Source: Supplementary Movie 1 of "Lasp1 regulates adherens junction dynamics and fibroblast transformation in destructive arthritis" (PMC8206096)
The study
The authors work with fibroblast-like synoviocytes (FLS), the fibroblasts of the joint lining, from patients with rheumatoid arthritis and from mouse models. They test what Lasp1 does in these cells by comparing FLS with and without the Lasp1 gene.

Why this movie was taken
It is one of a pair from a modified scratch assay. This one shows cultured FLS from hTNFtg mice, which overexpress human TNF and develop arthritis, with Lasp1 intact; the partner movie shows hTNFtg/Lasp1-/- FLS. Cells were grown in ibidi chambers to about 90% confluence, then the chamber was removed to leave a cell-free gap. Single panel, greyscale transmitted light, no fluorescent marker. The first frame shows the cell sheet at the top and the empty gap below. The supplement states one image every 5 min for 24 h; the file has about 423 distinct frames, more than that implies, so the exact duration is unsure. No clock or scale bar is visible in the frames supplied.

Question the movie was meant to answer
How do these cells behave at the edge of a cell-free gap over time, in movement, shape and contact with neighbours?

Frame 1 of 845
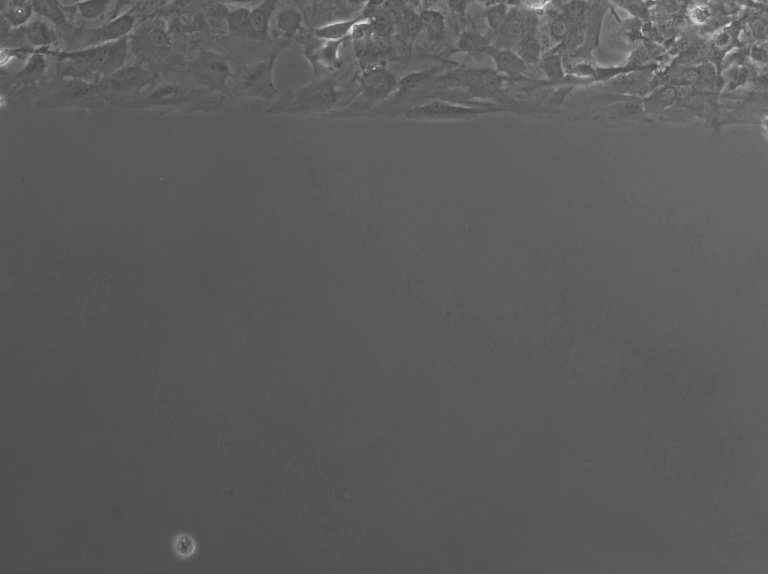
These are fibroblast-like synoviocytes, the mesenchymal cells that line the joint, taken from hTNFtg mice whose chronic TNF exposure drives them toward an invasive state. In the joint, such cells build the lining through cadherin-11 contacts and, in arthritis, migrate onto and erode cartilage. Crawling depends on Rac- and Arp2/3-driven actin protrusion at the front, integrin adhesions for grip, and myosin contraction to bring up the rear, while cell-cell junctions decide whether neighbours move together or separately. Lasp1, present here, is an adaptor that binds actin and is found at adhesions and leading edges in other cells. Removing the chamber gives the border cells a free side, so the assay tests how they polarise, advance and keep or break contact.

At this moment the sheet has not yet responded. Its margin is nearly straight, still moulded by the chamber wall, and several border cells lie stretched along it, with no obvious broad lamellipodia reaching into the gap. Behind them the cells are crowded and overlapping, yet rounded openings remain between some, as expected of fibroblasts near 90% confluence rather than a sealed epithelium. The single round, phase-bright body far out in the gap is probably a detached or dying cell.

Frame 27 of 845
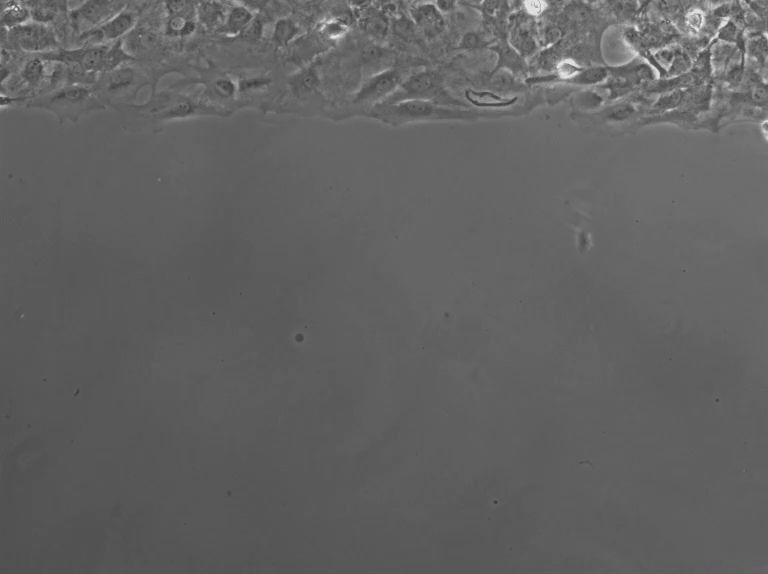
The border cells have begun to respond: they are pushing out short protrusions while the sheet itself has barely advanced. The margin moulded by the chamber has become gently scalloped, with thin, low-contrast lobes and small points reaching into the gap between concave stretches. This probably reflects local Rac- and Arp2/3-driven actin assembly on the free side, with contractile tension holding the edge inward between protrusions; Lasp1's contribution cannot be read from this movie alone. Several border cells still lie along the margin with their bodies close behind it, and none has broken away, so protrusion has started before clear forward polarisation or net migration.

Behind the edge, cells also use free space: the rounded opening in the middle of the sheet has filled in, whereas the larger one farther along persists and a small one has appeared near the margin. Contacts are therefore being remodelled, not simply tightened. The round body in the gap vanished early, supporting a loose, non-adherent cell.

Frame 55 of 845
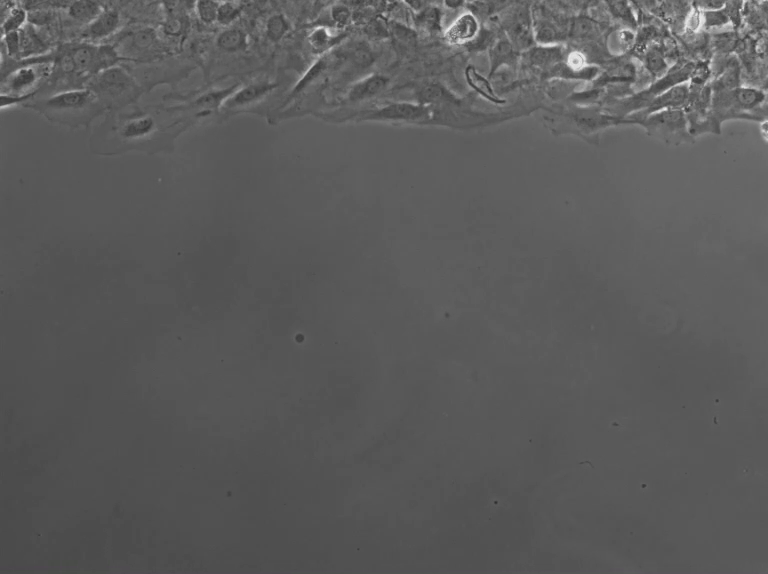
Protrusion has turned into forward movement, but only in places. One border cell that lay along the margin has turned, compacted its body and carried its nucleus to the front of the sheet, behind a broad, thin lamella fanning into the gap. Body movement following protrusion suggests that new adhesions under the lamella are holding, probably letting myosin pull the nucleus forward. This cell keeps its neighbours at its sides and rear, so it leads without detaching.

Farther along, another border cell pushes out a smaller pointed lamella, whereas the middle stretch remains smooth and shallowly curved, with a cell still lying along it. Tension along that edge may restrain protrusion. Just behind it, a cell has become slender and oblique to the margin, suggesting that reorientation reaches beyond the first row.

Cells have also closed the small opening near the margin and greatly narrowed the larger one. One bright cell has rounded up; whether for division or detachment is unclear.

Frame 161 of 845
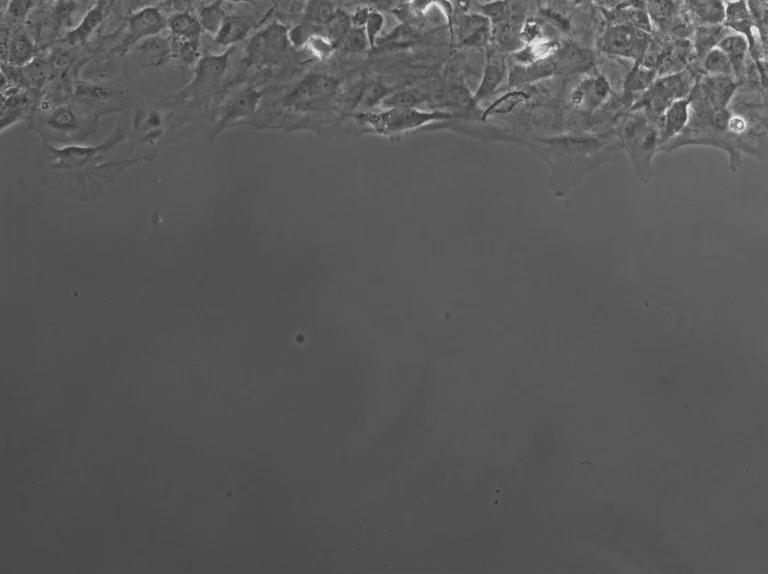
The border cells are advancing as separate leaders, not as an even front, and leading does not mean running straight ahead. The first leader slid along the margin as well as into the gap, stretching a long tail back to its neighbours before shortening it as cells behind filled in. Its lamella now reaches farther out, still attached, so cell-cell contacts are probably steering it as well as holding it.

Farther along, the other leading cell repeatedly reshaped its lobes before extending one broad, tapering lamella, while its nucleus lags behind, parallel to the margin. Beside it, a second cell has pushed out a pointed protrusion.

The smooth middle stretch barely advanced. A granular cell compacted inside the sheet, moved to this margin, then stretched along it without crossing, consistent with the suspected edge tension. The earlier rounded cell became paired bright bodies that have not spread; their ragged outline now makes death a plausible alternative to division.

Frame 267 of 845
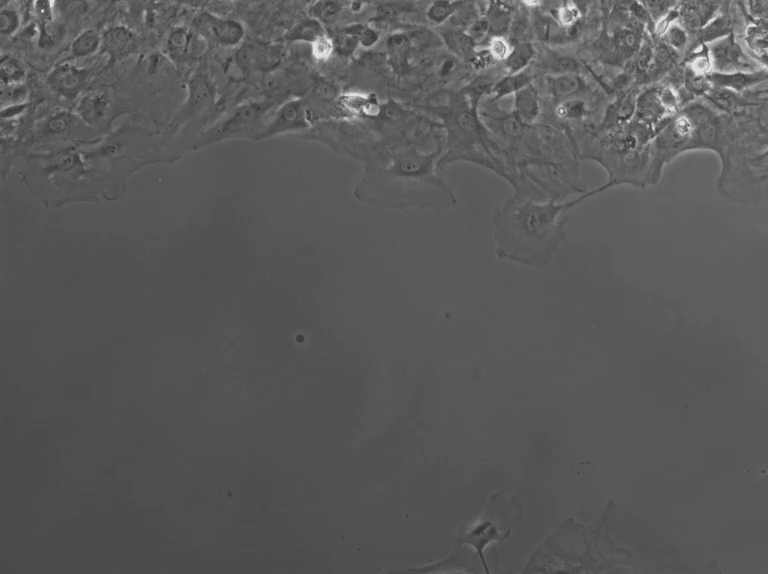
The second leader has become a polarised, crawling cell, and its contacts are giving way unevenly. Its nucleus moved from along the margin into the lobe, then its body swung outward behind a broad lamella. The side still gripping a neighbour was drawn into an ever thinner tail, suggesting that adhesion there outlasts the forward pull. Followers have spread in behind it, so it remains tethered rather than free.

The middle stretch has now broken outward: late in the interval a cell pushed out a lobe and quickly brought its nucleus up behind a wide lamella. The granular cell had rounded up nearby beforehand, perhaps relaxing that edge; any restraint was therefore temporary. The first leader barely advanced as a neighbour crowded alongside. Farther along, a concave stretch deepened between advancing cells, consistent with tension holding it back.

Cells are also entering from the far side, lamellae first, probably the opposite sheet closing the gap.

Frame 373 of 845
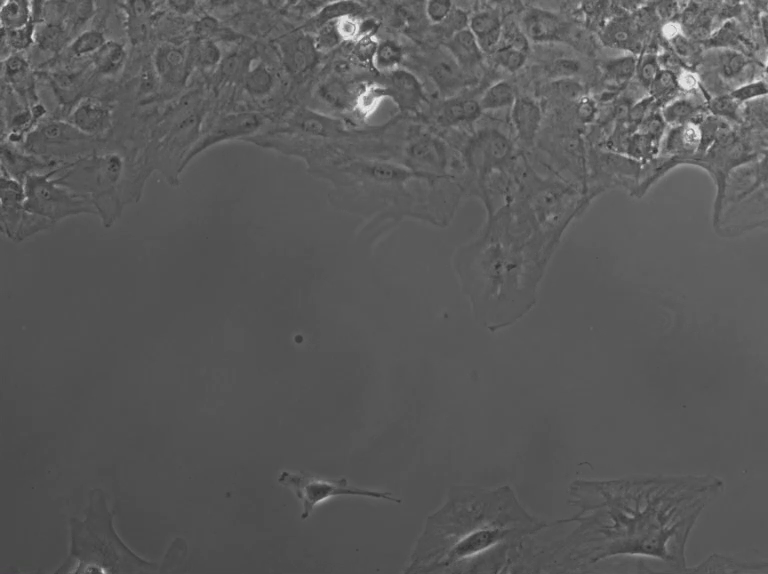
The second leader is now drawing a column of cells into the gap instead of breaking free. Its lamella and nucleus kept moving forward, while the thin tail was replaced by spread followers, so one smooth, probably taut flank now runs from its tip back to the sheet. This weakens my earlier reading that its contacts were giving way: the link seems to have been reinforced, letting traction at the front and the followers' own spreading advance together.

The middle cell shows that a lamella alone does not ensure progress. Its nucleus elongated parallel to the margin and stalled as the lamella widened sideways, perhaps because lateral contacts compete with forward pull. The two concave arcs persist.

On the far side, one cell behaves differently: it lost its long rear tail, became small and slender, and crawled alone, mostly sideways along the gap, repeatedly changing shape. Its broad neighbours advance slowly and touch through thin processes. Solitary and attached migration thus coexist, even with Lasp1 present.

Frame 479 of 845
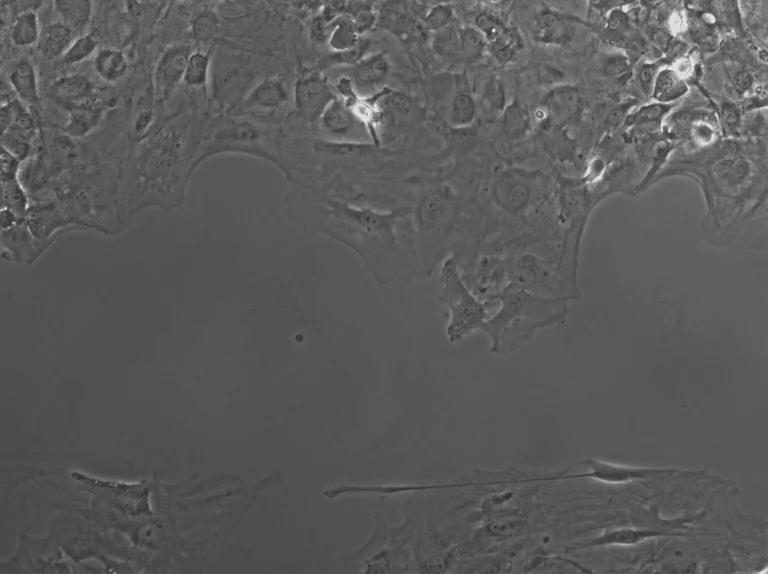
The second leader has divided at the tip of its column. It rounded up into a bright sphere, leaving a thin retraction fibre, and was soon replaced by two slender bodies side by side that spread into two cells. This strongly supports mitosis over death, although chromosomes are not resolved. Rounding requires most adhesions to be released, so the leader probably stopped pulling, yet the column kept its place because followers stayed spread around it. The daughters now push out separate protrusions, with little net gain at the tip.

The middle cell, stalled before, has carried its nucleus forward behind a wide lamella, and cells have filled the notch between it and the column. The flanking concave arcs persist.

On the far side, the lone cell's independence proved temporary. As it crawled back to its neighbours, its trailing process stretched thin and snapped, and the stranded tip shrank to a bright bead and disappeared, so adhesion at the rear probably outlasted the process. The cell then stretched along the neighbours' edge and grew a new long process. Its small spread foot advanced away from the body, so this one is probably an active second front rather than a stuck tail.

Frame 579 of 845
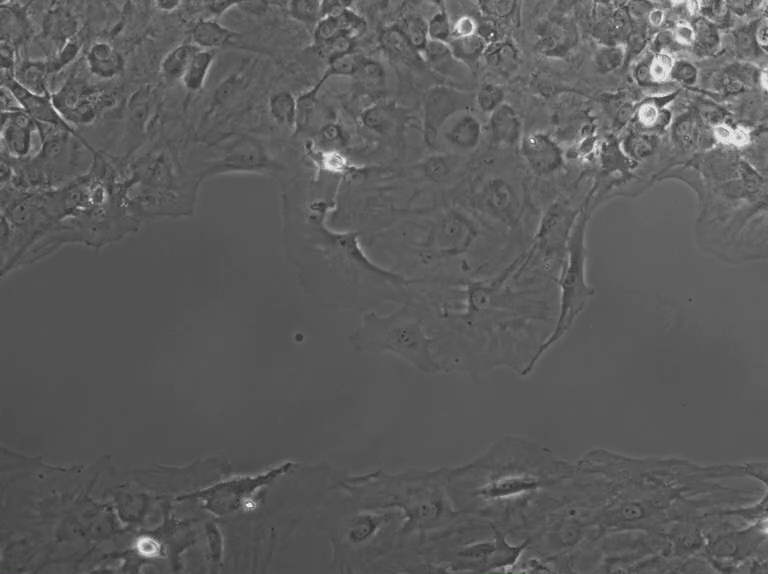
The column is widening into a shared front, and its leading role is passing among cells. After the division, one cell, probably a daughter, left the tip, crawled back across its neighbours, then turned and stretched along the taut flank with a process pointing into the gap. Another kept a broad lamella at the tip. The middle cell's front has merged with this group, so the space is now covered mainly by spreading together, with modest gain at the tip. The flanking arcs remain.

On the far side, the two-ended cell tore itself apart, its second loss of a long process. Its body moved off along the gap and out of view, while the distal foot broke away and moved in the opposite direction onto neighbouring processes. The foot kept extending and reshaping for about 25 images (roughly 2 h if each is 5 min), then shrank to a bright bead. It probably lacked a nucleus; its adhesions outlasted the connecting process. My "second front" therefore had some pull of its own but could not lead the cell. Neighbours have since closed the notch there, making a continuous front that approaches the column.

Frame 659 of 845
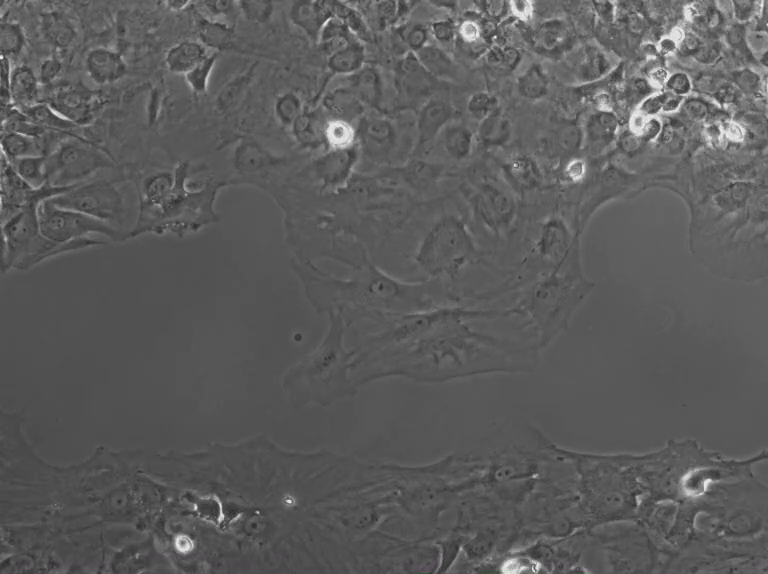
The column is now closing the gap mainly by broadening its front, with only modest forward gain. The tip cell steered obliquely, carrying its nucleus to one corner behind a new lamella that brings the two sheets noticeably closer. The cell behind it shifted the same way, then stretched parallel to the margin; a broad, smooth, slightly concave edge now spans the front beside the tip, probably held taut between adhesions at its corners. The slender flank cell lost its pointed process and flattened into the flank instead of becoming the next leader, which fits front position and contacts, rather than cell identity, deciding who leads.

The arc on one side narrowed as its neighbour edged across; the other barely changed. The far front gained little. A bright, rounded cell came into view among the far-side cells, in the direction the torn cell had left, but whether it is the same cell cannot be told.

Near the column's base, what appears to be one granular cell wandered, spread and rounded again. Such reversibility makes rounding alone a poor sign of death or division here.

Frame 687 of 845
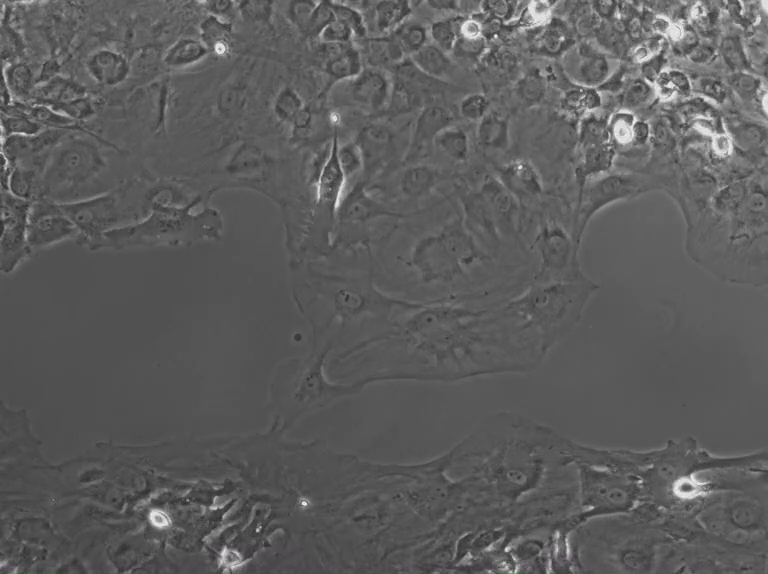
The two sheets appear to have met. The tip cell narrowed and crawled obliquely with its nucleus following, then extended a fine pointed process that reaches the far front late in the interval. It supplied most of that reach, since the opposing edge there moved little. This is probably exploratory first contact; a cadherin-11 junction is possible, but transmitted light cannot show one. As the tip cell narrowed, the edge beside it was drawn into a tight curve, while the broad taut front barely moved. Opposite that front, a far-side cell pushed out a wide lamella, so closure is becoming two-sided. The flanking arcs persist.

Near the column's base, a bright round cell spread into a slender, pointed form lying toward the front, with a fine tail ending in a bright bead. A slender companion beside it leaves division possible, but two daughters are not clear. A rounded cell behind one arc also flattened into a granular body, again showing that rounding can reverse.

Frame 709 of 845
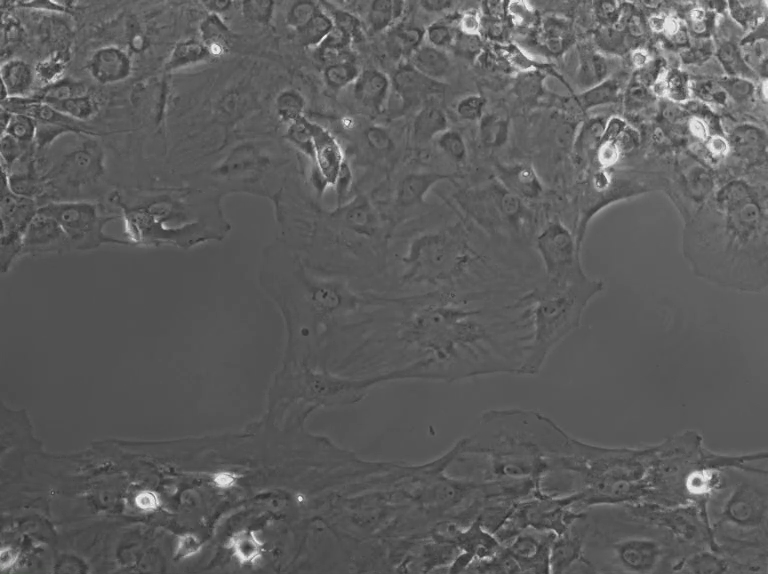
The fine contact has matured into a broad cellular bridge, confirming that the sheets have met. The tip cell's nucleus hardly moves, while thin cytoplasm spreads sideways around its exploratory process and fills the tight curve beside it. Adhesion at the far side has probably steadied that protrusion, allowing the lamella to widen. A cadherin-11 junction remains unproven, and overlap is possible. The bridge divides the visible gap into two bays, and the column's flank is spreading outward into one of them, so closure now proceeds sideways too. The broad front advances little, and the opposing far-side lamella ruffles and widens slightly without reaching it.

The granular border cell beside one persistent arc pulled its body back, then partly re-spread, leaving a thin lamella at the margin. Near the column's base, the slender cell rounded brightly, kept its processes, then elongated again and shifted back toward the sheet. With no daughters evident, this favours reversible adhesion and contraction over completed division.

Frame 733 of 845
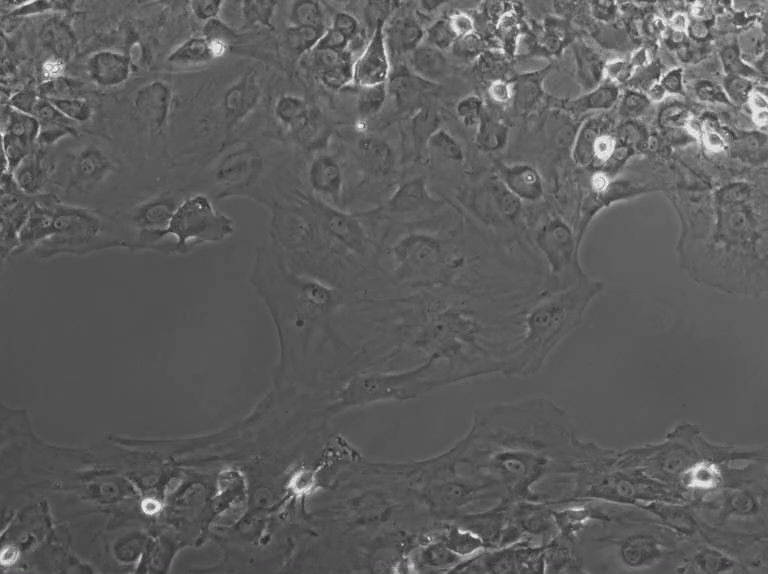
The bridge is holding without its builder's nucleus behind it. The tip cell's nucleus moved away from the crossing, and its body now lies slender along the broad front, while the bridge thickened and filled the nearby corner of one bay. Spread followers, firm far-side adhesions or overlapping cytoplasm could sustain it. The tip cell seems to have turned along the remaining free edge, perhaps because contact redirected its protrusion; the boundary between cells is unresolved.

A far-side cell that was bright and rounded elongated, crawled to the bridge's base and reached the bay margin with a ruffled front, its body still bright. The lamella facing the broad front advanced slightly, so both sides now contribute.

Motility is not always directed into the gap. Near the column's base, the slender cell threw a long process backward and followed it deep into the sheet, supporting reversible adhesion over death. The granular border cell likewise extended inward, then compacted beside its arc. The other arc barely changed.

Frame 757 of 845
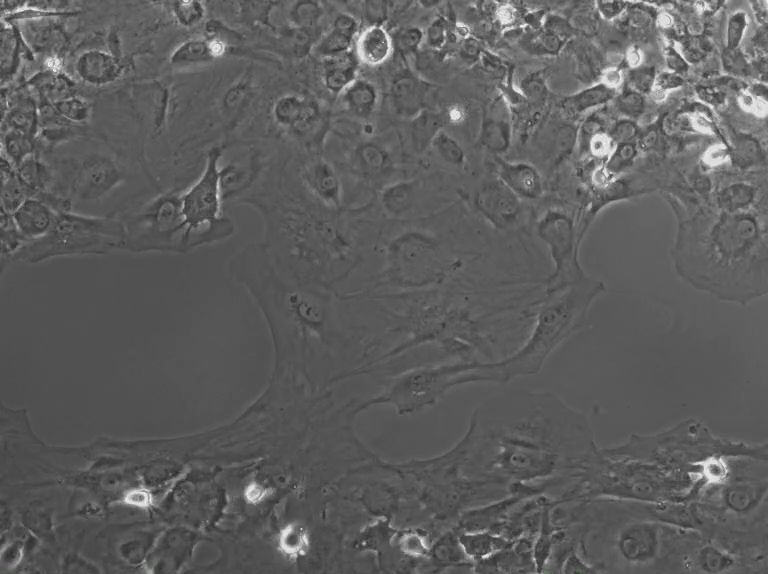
The cells are now closing the smaller bay from several sides, and the bridge no longer depends on the cell that built it. The tip cell's nucleus travels farther from the crossing along the broad front and its body pushes a blunt protrusion into the bay, while the bridge still widens at the bay's corner. The far-side lamella spreads forward until only a narrow channel separates it from the broad front, though no new contact is clear.

The bright far-side cell did not stay to help: it pulled in its ruffled front, rounded, briefly spread, then retreated into its own sheet. Spread cells therefore probably hold the bridge.

On the column's other flank, a lobe narrows one arc. The granular border cell beside it sent a long process inward and elongated behind it, leaving thin strands toward the margin; the other arc barely changes. Near the column's base, the slender cell has become a large, smooth sphere. Mitosis is again plausible, but no daughters have appeared.

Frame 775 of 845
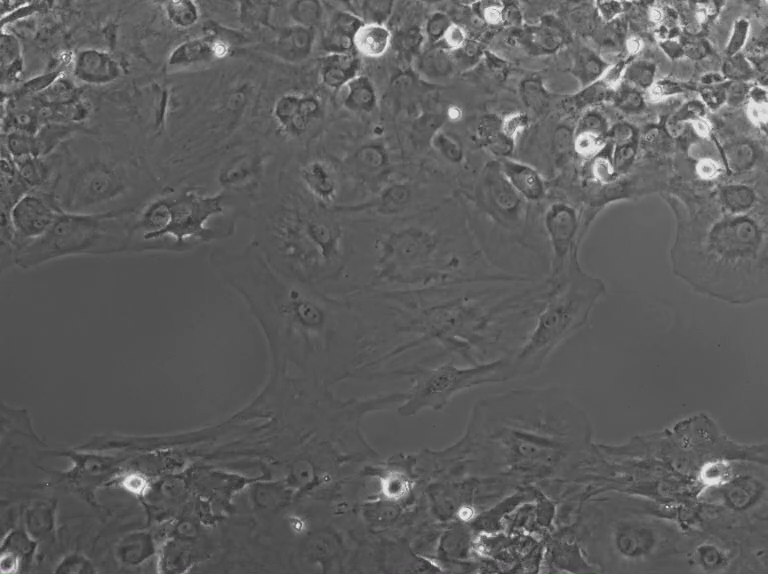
The cells keep shrinking the smaller bay from its margins, but the tip cell contributes less by advancing than by lying across it. Its blunt protrusion drew out into a tapered process while the nucleus slid a little farther from the bridge, so its traction is probably directed along the broad front. A smooth strip now lies behind that process, either very thin lamella or a slit opened as the cell shifted. The far-side margin crept inward, but contact across the narrow channel remains unproven.

The retreat of the bright far-side cell was probably temporary: what appears to be the same cell crawled obliquely back, rounding beneath the bay. A neighbour shrank to a small bright body, so detachment or death is plausible there.

The granular border cell withdrew its inward process and spread along the margin, while the column's lobe spread across the mouth of the adjoining notch. Closure here proceeds sideways, roofing over the arc's apex before its interior is filled, so part of the notch stays open behind the lobe. The opposite arc barely changed. The sphere near the column's base persists without daughters, leaving mitosis unresolved.

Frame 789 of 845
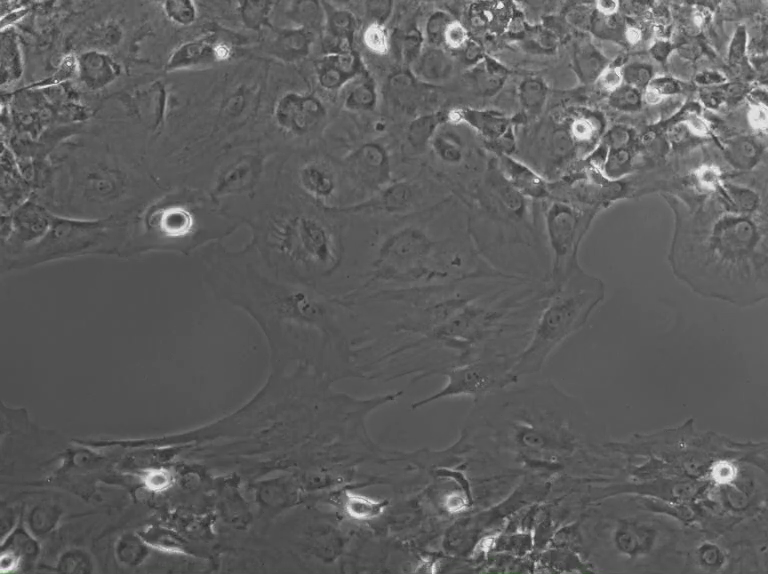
The tip cell has let go of the bridge it started, and the bridge holds without it. Its nucleus slid farther along the broad front and its tapered process pulled back; late in the interval two opposing points remained, one on the tip cell and one on the bridge. This suggests contraction overcame a narrow contact while the bridge's spread cells stayed anchored. The smooth strip now opens into the bay between those points, so it was probably a slit, not thin lamella. On the bay's other side, the far-side lamella appears to meet the tip cell, closing the channel, though overlap or a junction is unresolved.

The granular border cell stretched along its margin, then abruptly became a bright sphere; its earlier reversals leave mitosis unproven. Beside it, the column's lobe has met the border cells and pinched off the old arc's apex as a small closed hole, leaving a shallower edge to the large space. The opposite arc barely moved.

Near the column's base, the sphere became smaller and irregular without visible daughters, weakening the case for division. The bright far-side cell crawled back from the bay, and a small bright neighbour now bears a bent process, making death there less certain.

